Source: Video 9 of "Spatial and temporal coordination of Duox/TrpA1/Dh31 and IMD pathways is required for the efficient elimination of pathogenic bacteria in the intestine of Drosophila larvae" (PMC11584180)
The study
The authors feed third-instar (L3) Drosophila melanogaster larvae food containing fluorescent bacteria, follow where the bacteria go in the gut and what becomes of them, and test host genes, including the one for Dh31, a peptide hormone of gut enteroendocrine cells.

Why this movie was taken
It is a control on the state of the gut muscles in Dh31[KG09001] mutant larvae. The larva was fed for 1 hr with food containing GFP-producing Erwinia carotovora carotovora (Ecc); its gut was then dissected, put in Schneider medium and filmed live. A companion movie, Video 10, shows a Dh31 mutant gut after food without bacteria. Single panel, 800 x 600 pixels; it looks like ordinary colour light imaging, with no obvious fluorescence channel. No labels, clock or scale bar; frame interval, duration and orientation are not stated. The file has 4508 frames but only about 451 distinct ones, so most are repeats.

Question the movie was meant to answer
Does the dissected intestine of a Dh31 mutant larva fed Ecc show muscular movement, and if so, where and of what kind?

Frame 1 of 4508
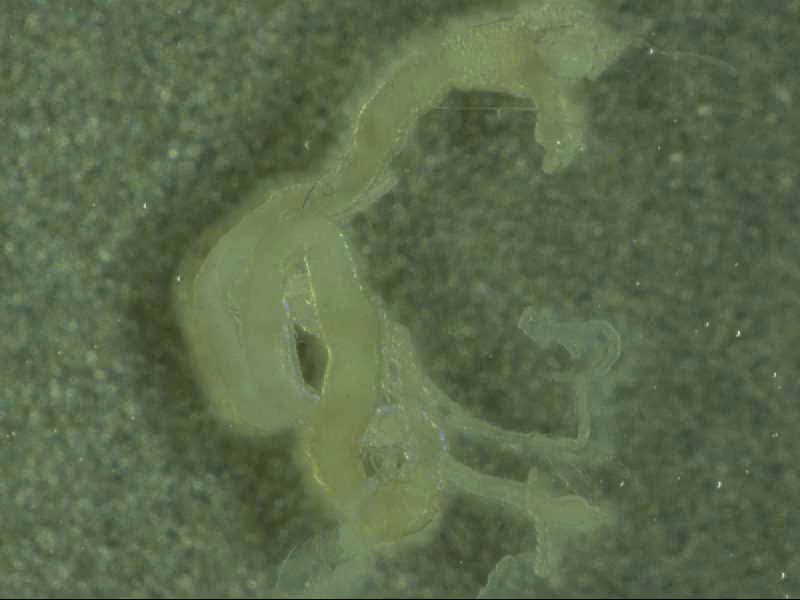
This is the isolated gut of a third-instar larva: a tube of absorptive enterocytes with scattered enteroendocrine cells, wrapped in circular and longitudinal striated visceral muscle. Circular fibres narrow the tube and longitudinal fibres shorten it; working together, they mix food and move it along. This muscle can contract without input from the brain, so a dissected gut can keep moving in Schneider medium, tuned by local nerves and gut peptides. Dh31 is one of these: in other work, enteroendocrine Dh31 promotes contractions in parts of the larval midgut and, in adults, helps expel ingested bacteria. Here the larva carries a Dh31 mutation and ate Ecc for an hour, so the movie asks which movements remain without normal Dh31 signalling.

The midgut is folded into thick loops that lie against one another, with an even outline and no sharp constriction or obvious tear along the visible stretches. Its pale yellow-brown content suggests that food still fills the lumen. Thinner branches and translucent lobes are probably attached hindgut, Malpighian tubules, caeca or salivary tissue, but I cannot assign the anterior end with confidence. Bacteria cannot be located without a fluorescence signal. One frame cannot separate relaxed muscle from steady tone, so contractility remains open.

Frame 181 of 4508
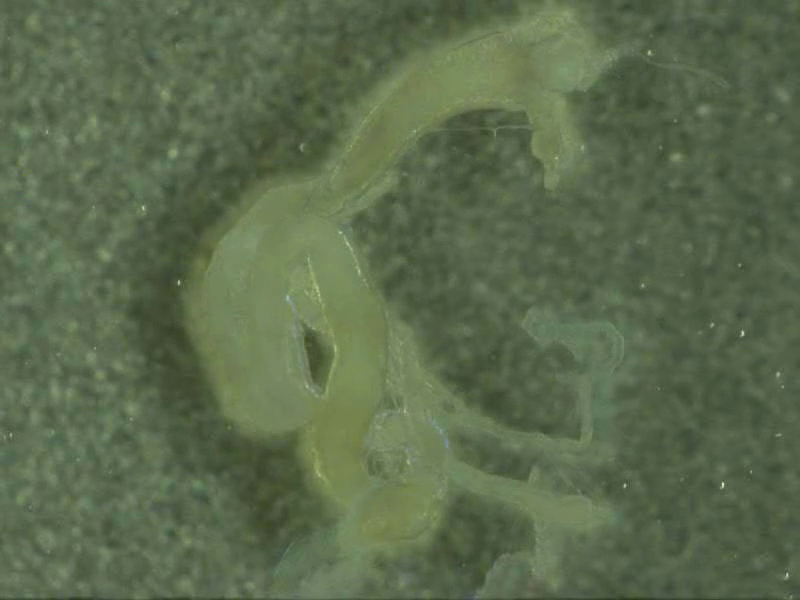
The visceral muscle is still active in this isolated mutant gut, and its activity travels. One contraction is already under way as the movie opens, and three more follow before the limb rests. In each, the free limb narrows beside the side lobe, and the narrowed place moves along the tube toward the coils while the wall behind it refills. Circular fibres therefore probably tighten as a moving ring, with longitudinal fibres bending the limb, and excitation passes between neighbouring fibres without the brain. Between waves the inner edge returns to the smooth arch seen now. The side lobe and the fine strand across the bend are carried along; the strand is probably a trachea, or else a remnant of the muscle tethers known to link the caeca to the midgut (PMC2933646).

The rounded knob, trailing thread and side lobe suggest proventriculus, oesophagus and a gastric caecum, so this limb is probably anterior midgut, firmer than my earlier reading. The waves then run from the mouth end backward, the direction of propulsion. Peristalsis-like contraction thus persists in this mutant after Ecc feeding, but no expulsion of content is visible. The unknown frame interval prevents a rate in seconds.

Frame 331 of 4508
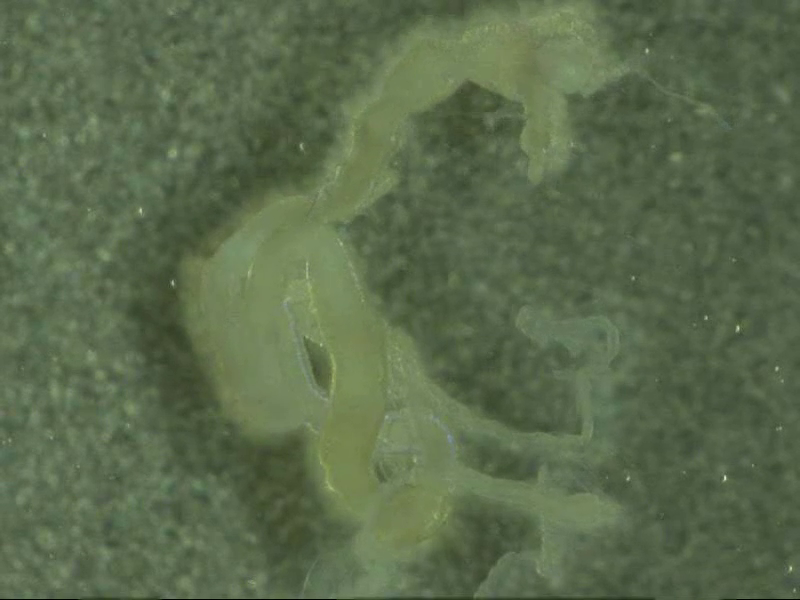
The anterior midgut muscle sends out two more complete contraction waves and starts a third. The first is slow and carries far: the limb narrows beside the caecum, and the narrowing moves along the whole limb to its base before the wall reopens into an arch. A second follows after a rest. A third begins before the limb has fully relaxed, leaving it sharply angled beside the caecum, with the slim, scalloped outline of the strongest contraction in this stretch. The scalloping suggests that circular fibres are tight at more than one site while longitudinal fibres shorten and buckle the wall. Each wave starts beside the caecum, so that region probably acts as a repeated starting point.

The coiled midgut also deforms: its outer shoulder bulges and the gap between adjacent loops narrows, although a pull from the anterior limb could explain part of this. The slender posterior branches mostly keep their shape. Ordered waves thus persist in the mutant, but I cannot see content expelled, so effective propulsion remains unproven.

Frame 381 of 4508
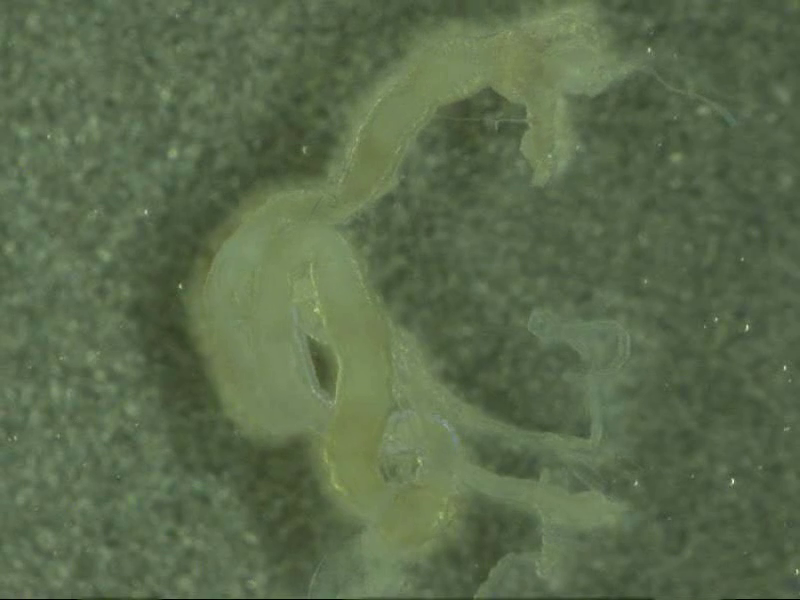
The anterior limb recovers from its strong contraction while new waves keep leaving the caecum in quick succession. The narrow, scalloped stretch leading to the coiled loops becomes wider and smooth-edged, as expected if circular fibres relax and luminal content distends the wall again. The outer shoulder of the coiled midgut also rounds off, whereas the posterior branches hardly change.

Two waves pass and a third is starting now. In each, the kink forms beside the caecum, moves toward the loops as the inner edge flattens, and is gone before the next one reaches mid-limb. The steps of each cycle join into one moving narrowing, which separate twitches would not produce, so excitation is probably conducted through coupled muscle fibres. The next wave begins about when the last reaches the limb's base, as it would if a site near the caecum fires again soon after recovering. Repeated conducted contraction without normal Dh31 signalling is therefore well supported, but I see no content carried through the loops.

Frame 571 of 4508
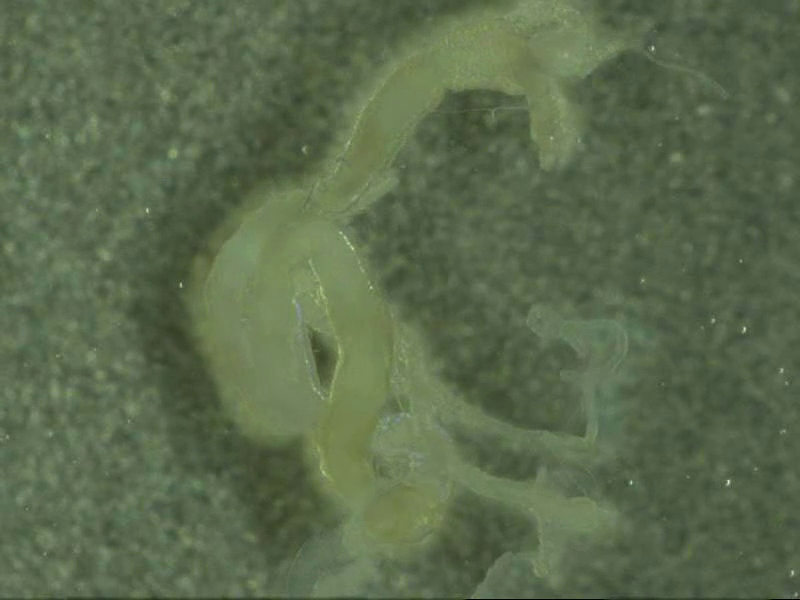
The probable anterior midgut keeps contracting rhythmically: four waves leave the caecum region in this stretch. The wall kinks beside the caecum, the narrowing moves down the limb as a corner, and the wall behind it smooths into an arch. All four run the same way, but they do not go equally far: the second and third reach the limb's base and end in a marked narrowing there, while the others fade sooner. Spacing varies too, with the first two close together and a longer rest before the third, so the starting site is rhythmic but not clock-like. The caecum shortens and lengthens as well, so it may contract itself rather than being only carried along.

A slower change builds beneath these cycles. The base of the limb moves outward over the coils and exposes a tongue of tissue beside it, perhaps a piece of gut previously hidden, as longitudinal tension would produce. The lower midgut loop also tilts, and its darker content becomes less distinct while the rounded end stands out. That may be slight displacement of food or just rotation of the loop; I still see no expulsion.

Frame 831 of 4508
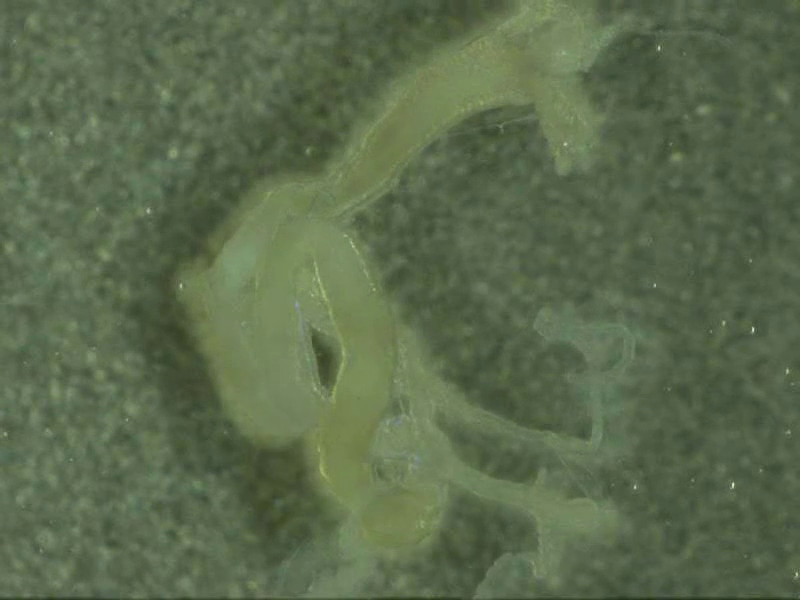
The anterior midgut muscle fires a burst of six waves and then falls quiet, relaxing more fully than before. Five follow each other quickly, each kinking the wall beside the caecum and moving toward the coils, and during this burst the limb shortens and becomes slim and scalloped. The sixth is faint and fades early. The limb then widens, and its inner edge opens into a long, smooth arch, probably as both layers relax and luminal content refills it. Waves and overall tension rise and fall together here, as if closely spaced contractions leave too little time for full relaxation. The tissue tongue at the limb's base now lies flush against it, so the exposure I described earlier was reversible.

Meanwhile, the outer coil wall forms a small bump that appears, flattens and returns before growing into a blunt point, with a flattened flank above it. The point is clear while the limb is at rest, which argues against simple passive pulling and suggests local contraction of the coil, although a hidden loop sliding outward could look similar. The lower loop keeps its darker content, so motility persists in the mutant without visible expulsion.

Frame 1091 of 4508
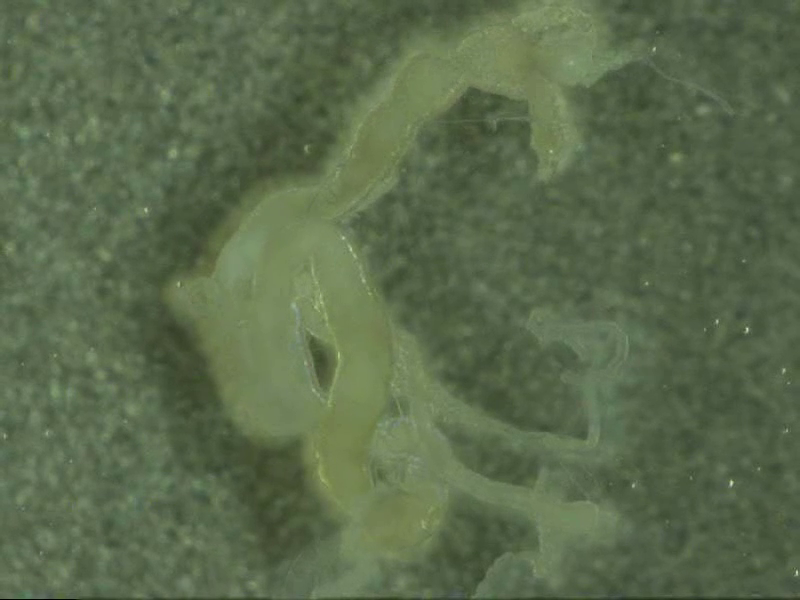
The anterior midgut resumes slowly after its rest: four waves pass and a fifth is starting, so its visceral muscle still acts repeatedly without normal Dh31 signalling. The first two are well separated, and the second carries right down to the limb's base, leaving it narrowed there while the rest of the tube refills. The later ones come closer together, and the limb becomes slim and scalloped as they do. Each begins beside the caecum and moves toward the coils. Waves thus speed up as a bout develops, and tension builds with them. The caecum also becomes slimmer, probably through contraction of its own muscle, though rotation could contribute.

The point on the coiled midgut sharpens, blunts and then protrudes further. It sharpens once while the anterior limb is arched and again while it is kinked, which favours local coil contraction over passive pulling, although a shifting hidden loop remains possible. As the coil blunts, the posterior branches swing suddenly away from the coils and then drift back, more like a slip or twitch of gut attached to them than steady drift. The lower loop retains its darker content, so there is still no visible expulsion.

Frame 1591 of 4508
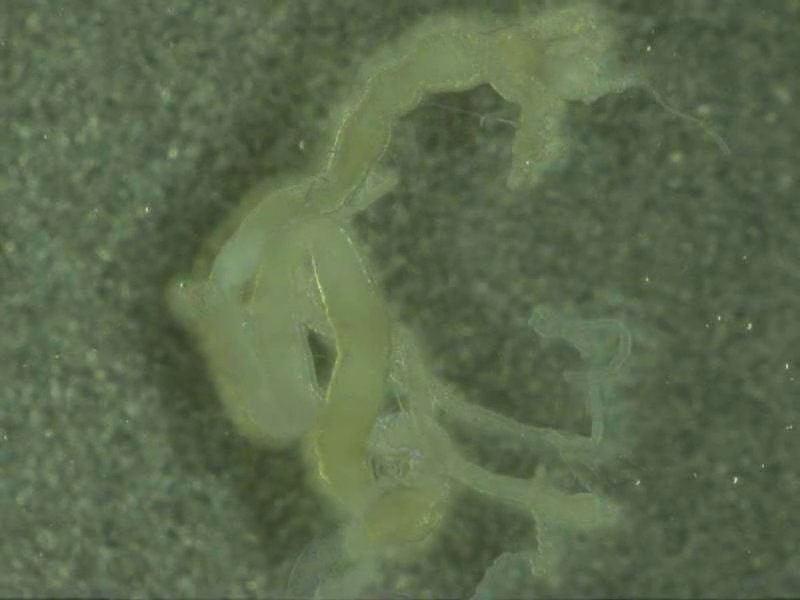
The anterior midgut muscle sends out ten waves in two bouts with a long rest between them, so vigorous motility has not faded in this mutant gut. The first bout is rapid and the limb shortens during it; the waves then space out and stop, and the inner wall stays arched. Activity returns with isolated waves, then quick ones, and ends in one of the strongest contractions so far. Now the limb is slim, scalloped and sharply angled beside the caecum, which is drawn toward the coils. Shortening and narrowing together point to longitudinal and circular fibres acting at once. The tissue tongue at the base is exposed again.

The coiled midgut is active in its own right. Its point sharpens, collapses until the outer wall is smooth, and re-forms about four times, and it does so even while the anterior limb rests between bouts. Passive pulling by the limb cannot explain that, so a local contraction that puckers the coil wall is now more likely, perhaps together with sliding loops. A small cleft opens behind the point. The lower loop keeps its darker content, so this movement still brings no visible expulsion.

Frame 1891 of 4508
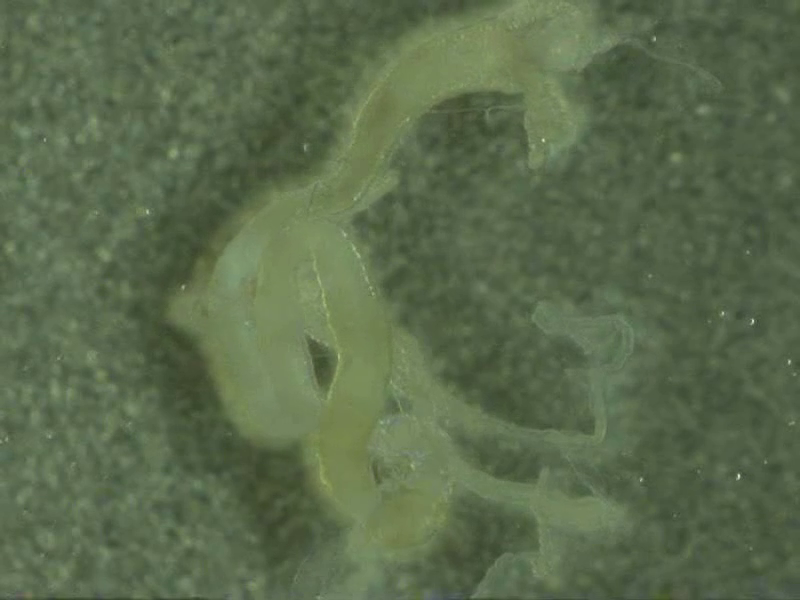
The anterior midgut muscle fires a run of about eight waves in close, regular succession, then relaxes. Each begins as a kink beside the caecum and moves toward the coils; a new one starts about when the previous one reaches the limb's base, so the inner wall seldom returns to a full arch between them. The even spacing fits a starting site near the caecum that fires again as soon as the muscle has recovered. Overall shortening is high while the run lasts, probably because longitudinal fibres do not fully let go between beats.

When the run ends, the limb widens, the caecum swings back away from the coils and the tissue tongue is less exposed, probably as both muscle layers relax and content refills the lumen. The coil's knob broadens, and its fold reaches further across the outer loop while shifting a little along it, again fitting local contraction together with shifting loops. The lower loop keeps its darker content, so vigorous motility persists in the mutant without visible expulsion.

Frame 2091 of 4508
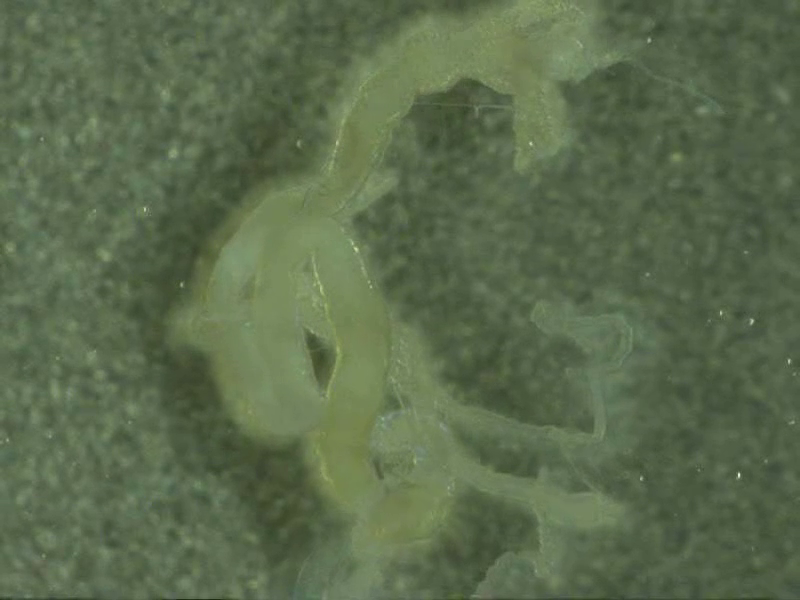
The anterior midgut muscle goes from rest into another bout of four waves, and the next is already forming. The first two are well separated and run right to the limb's base; the later ones come faster. At the end the limb carries two bends at once, one beside the caecum and one nearer the coils. These are two successive waves on the tube together: the earlier is still travelling when the later begins. Longitudinal tension builds with them, the limb becomes slim and scalloped, and the caecum is drawn toward the coils while the tissue tongue stands out again.

The coil's fold changes place. Its point gives way to a broad knob further along the outer coil, and a crease then crosses the loop at the new level. A contraction spreading slowly along the coil or a loop sliding over its neighbour could do this. As the stretch begins, the posterior branches also jump away from the coils and then creep back, a sudden slip or twitch rather than rhythmic movement. The lower loop keeps its darker content, so strong motility still produces no visible expulsion in this mutant.

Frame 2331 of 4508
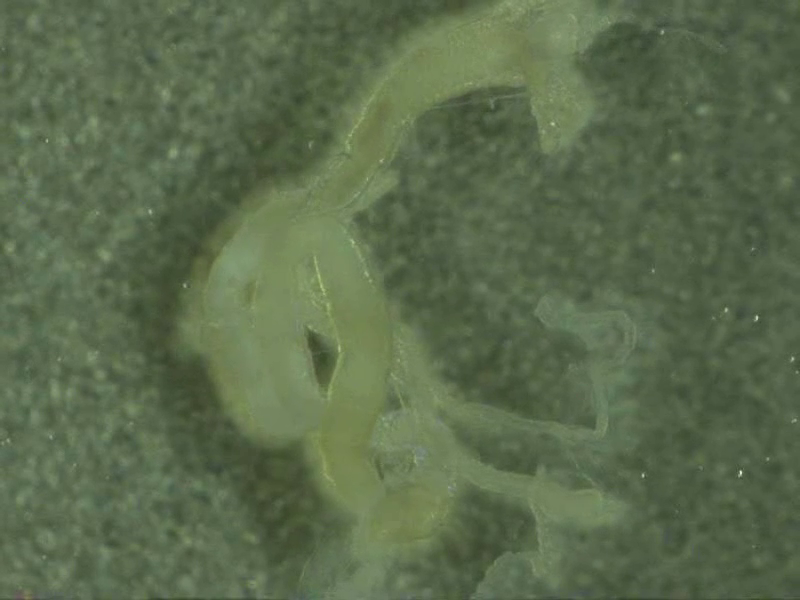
The anterior midgut muscle drives a run of seven regular waves and then relaxes into an open arch. In each, the wall kinks sharply beside the caecum, the kink moves down the limb as a corner, and the next kink forms at the caecum about as it arrives, with no full arch between cycles. The limb stays shortened throughout, one of its most contracted states so far. In the final relaxation it widens and loses its scalloping, its inner wall swings across the fine strand, and the caecum moves away from the coils. Probably both muscle layers let go together and luminal content redistends the tube.

The coil's fold keeps its new place and pulses slightly, but its pulses do not keep time with the limb's waves. The waves probably do not simply run on into the coil; they fade near the limb's base, perhaps because conduction is weak at that bend. The limb still holds a brownish patch near its base and the lower loop keeps its content, so no net propulsion is visible in this mutant.

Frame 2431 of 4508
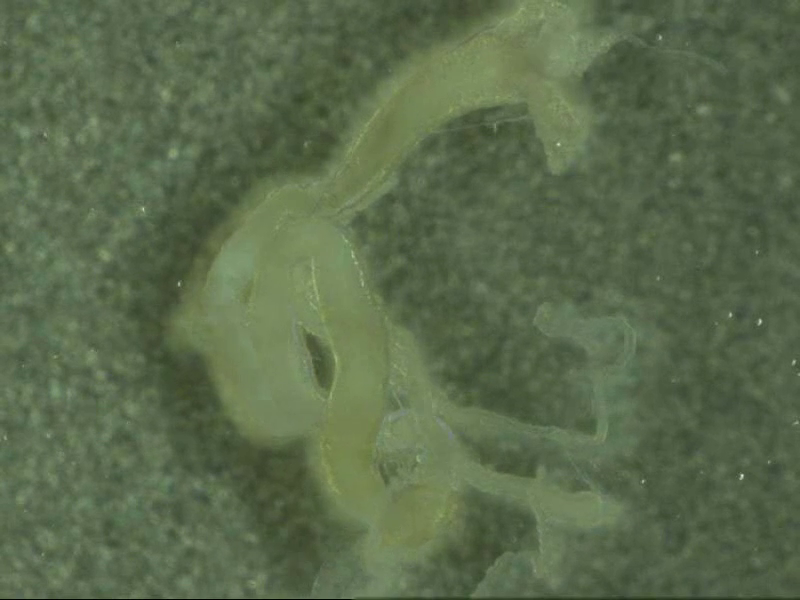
The anterior midgut muscle is at rest in this stretch, while the coiled midgut remains active. The last wave has left the limb, and no new one starts: the inner wall keeps its open arch and the tube stays wide. Waves therefore come in bouts separated by true pauses, as if the starting site near the caecum falls silent rather than the muscle failing. The caecum gradually lengthens and slims, and the anterior end settles slightly toward the coils, probably through mild remaining tone or elastic recoil.

The coil's point protrudes further and sharpens while the anterior limb is at rest. Local coil contraction or a sliding loop fits this better than a pull from the limb. The neighbouring loop also becomes more curved, and the gap beside it lengthens and narrows.

The brownish patch at the limb's base spreads along it and becomes less distinct, which may be local redistribution of food or slight rotation of the tube. The lower loop stays filled, again without visible expulsion.

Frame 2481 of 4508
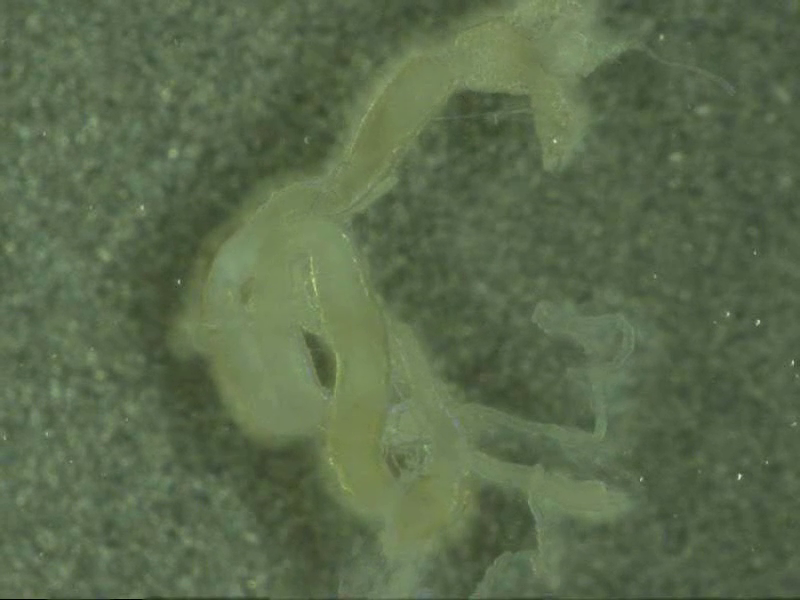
The quiet period ends as the anterior midgut muscle starts a new wave, caught here in several steps. The inner wall stays arched at first, then a shallow notch forms beside the caecum. The notch deepens and shifts toward the coils, leaving the wall behind it nearly flat. Because the limb was at rest beforehand, this wave must have been started locally beside the caecum rather than carried over from an earlier one, and excitation then probably passes between coupled muscle fibres.

The outer wall is now indented opposite the inner corner, so the limb is narrowed from both sides. Circular fibres are therefore probably tightening as a ring, rather than longitudinal shortening alone bending the tube.

Brownish content stands out on the coil side of the narrowing, where the wave might push it, although tube rotation could also expose it. The lower loop and its neighbouring tissue shift abruptly sideways before this wave begins, so the wave did not cause that; a twitch or slip of the posterior gut is more likely. The lower loop remains filled, so local propulsion is possible while expulsion is still not seen.

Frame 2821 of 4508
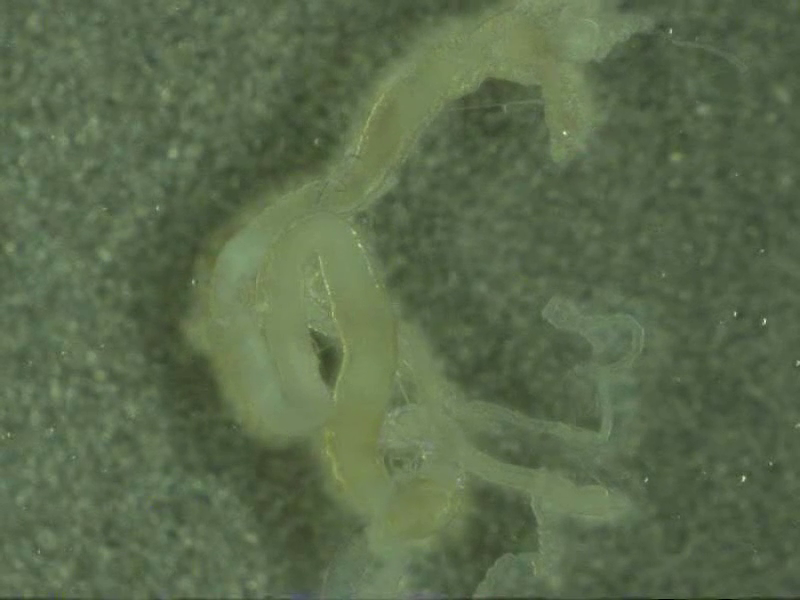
The anterior midgut muscle is back in a sustained bout: its first wave finishes and about nine more follow, closely spaced throughout. Each kinks the wall beside the caecum and moves toward the coils while the limb slims into a scalloped tube. Brownish content fills a short bulge near the limb's base, with narrower stretches on either side, probably because circular fibres squeeze the neighbouring segments. The brownish region later lengthens back along the limb, so some content may slip backward past the narrowing, and ordered waves need not mean one-way delivery; rotation could also contribute.

The coiled midgut rearranges quickly, both early in the bout and again at its end: the point shrinks, the groove between outer and inner loops opens toward their bend, and the inner loop becomes distinct from the outer one. In between, the fold returns. Local relaxation and refolding of the coil, or loops sliding, could each do this.

The tissue tongue shows during an arch yet lies nearly flush during the current kink, so it is not a reliable tension indicator. The lower loop remains filled, without visible expulsion.

